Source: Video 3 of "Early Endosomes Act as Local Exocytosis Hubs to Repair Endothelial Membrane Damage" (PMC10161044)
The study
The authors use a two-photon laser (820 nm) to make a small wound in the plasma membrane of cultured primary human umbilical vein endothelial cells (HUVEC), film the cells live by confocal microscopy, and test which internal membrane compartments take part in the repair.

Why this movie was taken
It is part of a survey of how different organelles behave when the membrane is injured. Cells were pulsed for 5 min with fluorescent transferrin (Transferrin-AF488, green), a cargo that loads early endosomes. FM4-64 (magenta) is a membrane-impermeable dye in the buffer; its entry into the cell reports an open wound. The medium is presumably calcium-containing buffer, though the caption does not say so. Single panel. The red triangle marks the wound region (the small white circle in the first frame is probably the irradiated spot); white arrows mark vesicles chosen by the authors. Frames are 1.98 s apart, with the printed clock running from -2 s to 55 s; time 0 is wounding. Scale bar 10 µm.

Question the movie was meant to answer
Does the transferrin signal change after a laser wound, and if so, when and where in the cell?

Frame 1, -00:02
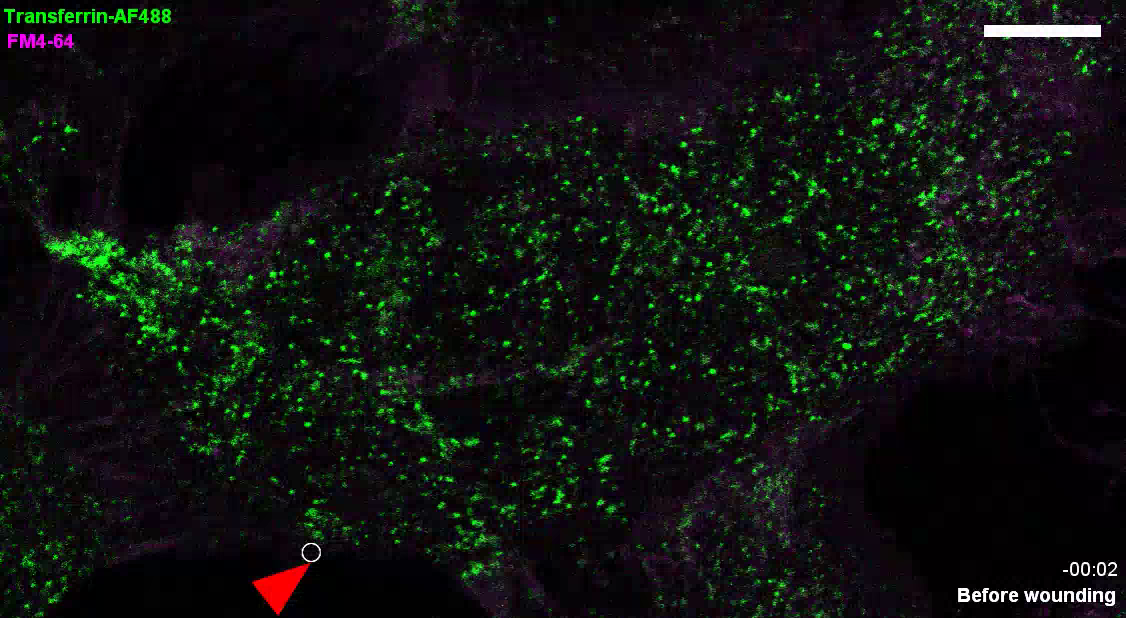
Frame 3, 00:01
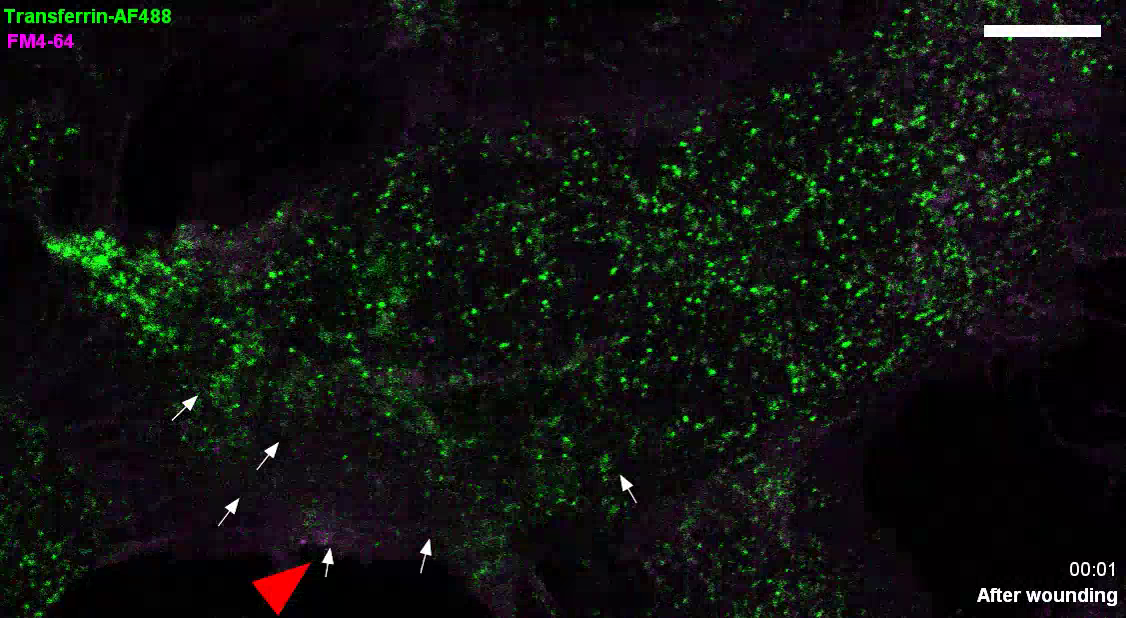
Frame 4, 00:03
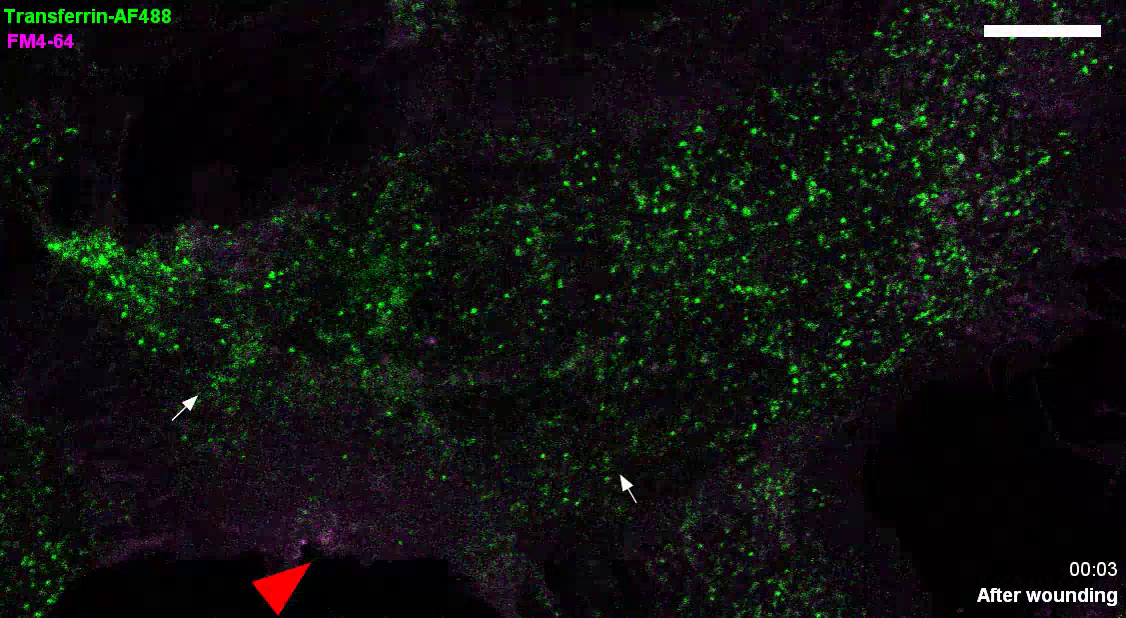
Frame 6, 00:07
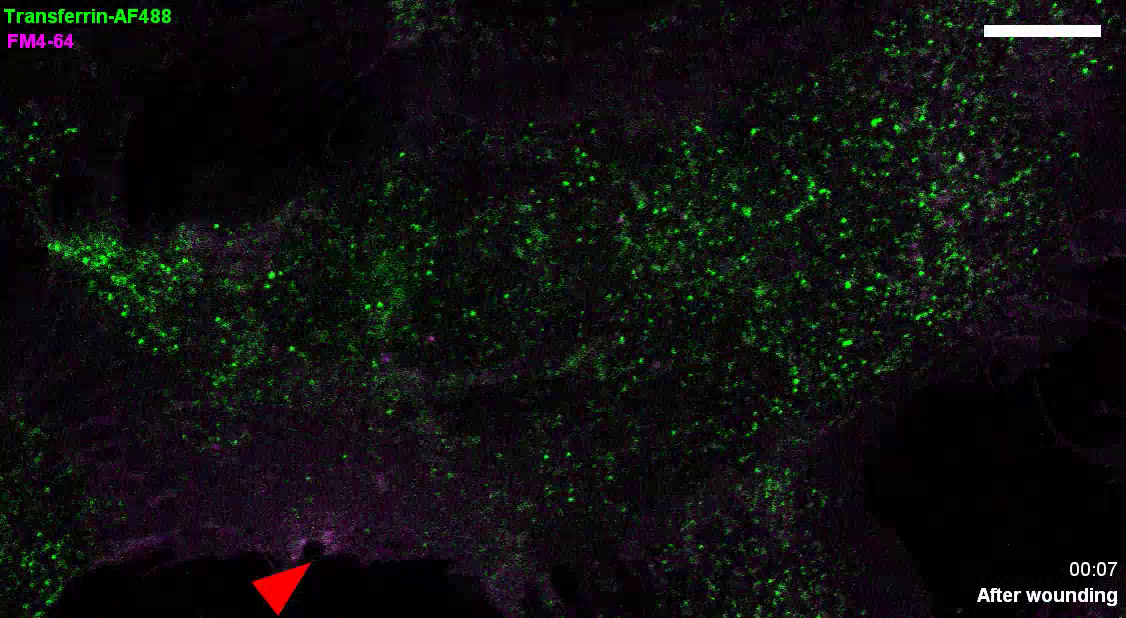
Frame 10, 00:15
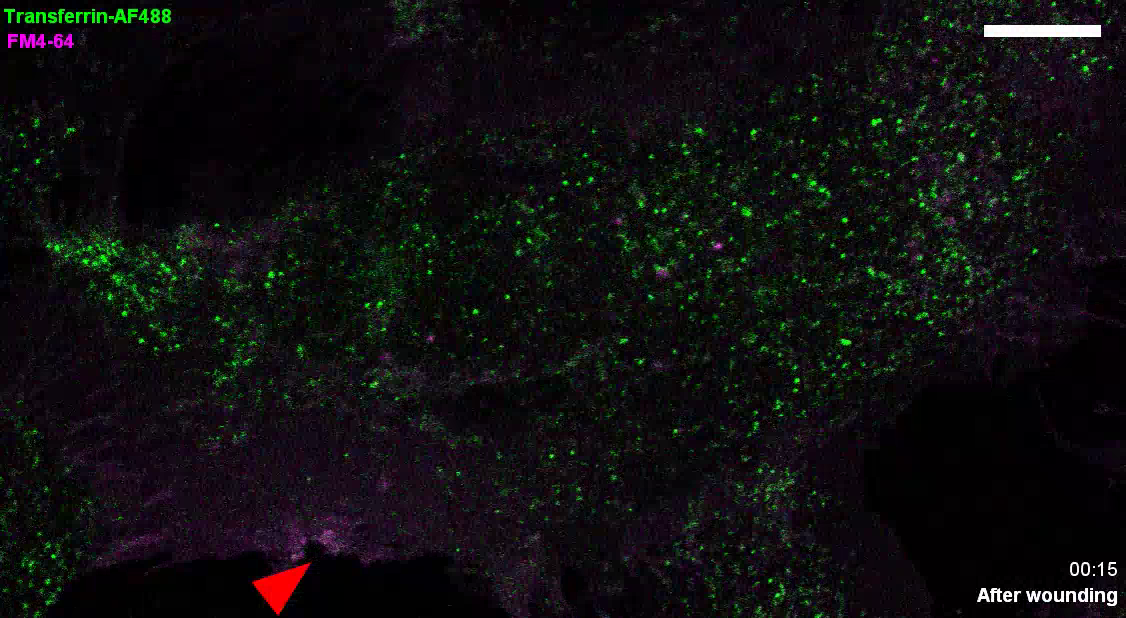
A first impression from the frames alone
Endosome loss spreads from the wound within seconds, far beyond the FM4-64-filled zone, and then stalls. Frames: transferrin puncta near the wound go between frames 2 and 3. Partial loss then reaches the mid-cell by frames 4-6 and nearly stops, while the probable neighbouring cells keep their puncta. Known: calcium enters through open wounds and can trigger vesicle fusion within seconds. Inference: a calcium signal that decays with distance, or a limited pool of fusion-competent endosomes, drives exocytosis of early endosomes. A front moving several micrometres per second and then stalling could separate simple influx and diffusion from a regenerative release wave. This is the main event of the movie.

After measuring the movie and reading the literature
Endosome loss sweeps outward from a cell wound
In three wounded cells, early endosomes vanished first beside the hole and seconds later, in smaller share, up to about 60 micrometres away; in the one cell with a fusion reporter, many distant ones had fused with the cell surface, probably triggered by incoming calcium.

What cannot be said comes first. No movie shows calcium and endosome loss together far from the wound, so the cause of distant loss is inferred; and 2 s frames cannot separate influx and diffusion from a regenerative wave, or falling calcium from a spent pool of endosomes.

What is seen is clear. When the membrane is opened at the lower margin of this endothelial cell, transferrin endosomes within 15 µm are mostly gone in the next frame. Those at 25-40 µm go mainly one frame later, and a smaller share at 40-60 µm over the next two or three. Within six frames 88 of 105 puncta are lost within 15 µm, 109 of 254 at 25-40 µm and 64 of 211 at 40-60 µm, against 6 of 36, 27 of 203 and 25 of 193 in a sham window; beyond 60 µm nothing is above sham. Then loss nearly stops. FM4-64 fills only the first 15-20 µm, so the first reader's observation holds. The speed, 10-20 µm/s, is rough: part of the delay may be scan order, and the row-matched test is weak in this movie.

The delay is firmer elsewhere. In Video 4, level with the wound, distant loss comes one or two frames late (rho = 0.75), and in Video 1 the same test gives 0.41. Video 4 also shows what the loss is: beyond 40 µm, 22 of 37 vanishing endosomes lit up the pH-sensitive transferrin receptor at the same spot, against 3 of 48 that stayed. Fifteen did not, and this is one cell. In the main movie, local haze replaces the puncta, which fits fusion but does not prove it. Late endosomes in Video 2 are also lost at a distance (20/189 vs 4/181), so the response is not special to early endosomes.

The paper supplies the mechanism: EGTA blocks loss, a sub-wounding laser pulse does nothing, and a calcium front crosses the cell within 3 s. Histamine's failure to cause loss, and few far events in the nanobody assay, argue for a high threshold and a weak distant response.

The finding is largely in the paper already. Its text says strictly local, but Fig 1 plots loss in far rings, and Figs 3B and 5B,C,E plot exocytosis peaking later in farther rings. I found no remark on this delay or its speed there or in passages of two related papers. What remains is a modest correction: distant endosomes also take part, later and less often.

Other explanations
1. Bleaching or tracking failure: excluded as the main cause by neighbours, sham windows and low-power controls; explains the slow later decline. Under 3%.
2. Focus change or movement: haze could mimic blur, but surviving puncta stay sharp, neighbours are stable, and in Video 4 the reporter brightens at the lost sites only. About 5%; may add near the retracting margin.
3. Scan order: the wound is low in the main frame, so upper rows are scanned earlier. It can shift at most one frame. Row-matched tests keep the delay in Videos 4 and 1 but only weakly in the main movie. It blurs the speed, not the existence of the delay.
4. Endosome rupture into cytosol: not excluded for transferrin itself, since no fusion reporter was in that movie; in Video 4, 22 of 37 distant losses reached neutral pH at a persistent spot, as surface fusion would give. About 5-8%.
5. Regenerative calcium release wave instead of influx plus diffusion: about 30%, untested; 2 s frames cannot decide.
6. Spent fusion-ready pool versus falling calcium as cause of the stall: not separable. Rim position favours loss beyond 25 µm in Videos 1 and 4 (logit edge distance -0.55, -0.79) but not in the main movie (+0.24): 2 of 3 cells, so no general claim.

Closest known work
PMC10161044 (source, opened) is nearest: same loss, same calcium-exocytosis explanation, and the delayed distant peaks are in its plots. What is left: saying that distant endosomes take part with a delay, a rough speed, and same-site fusion of distant endosomes counted in one cell.
PMC10667805 (opened, keyword passages only): calcium-triggered early-endosome exocytosis after focal and diffuse injury, with TIRF fusion evidence; no outward front in the passages returned.
PMC11672324 (opened, keyword passages only): same group of methods (rings, TfR reporters), endocytosis after the exocytosis; no front in the passages returned.
PMC7895973 (abstract only): spatio-temporal calcium model after laser wounds; not endosomes.
PMC13738708 (abstract only): calcium front between endothelial cells that slows and stops; not endosomes.

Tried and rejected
Bleaching, neighbour loss and tracking failure as cause. Scan order as full cause. Rim preference as a general rule: 2 of 3 cells only. Loss beyond 60 µm: not above sham in the main movie; too few puncta in Video 4 (5/15 vs 3/11) and Video 1 (0/12 vs 0/12). Histamine check in Video 5: a large jump near frames 14-16 gave 34-39% apparent loss, back to 11-17% later, so unusable; I rely on the authors' count. The right-hand region was dropped as a control because it seems to include the wounded cell. Spot signal within 5 µm is unreliable: it rises again at frame 4 (0.25 to 0.41), perhaps FM4-64 bleed-through. Front shape was not fitted; 2 s frames cannot decide it. Sham windows used a slightly lower spot threshold because the signal had faded.

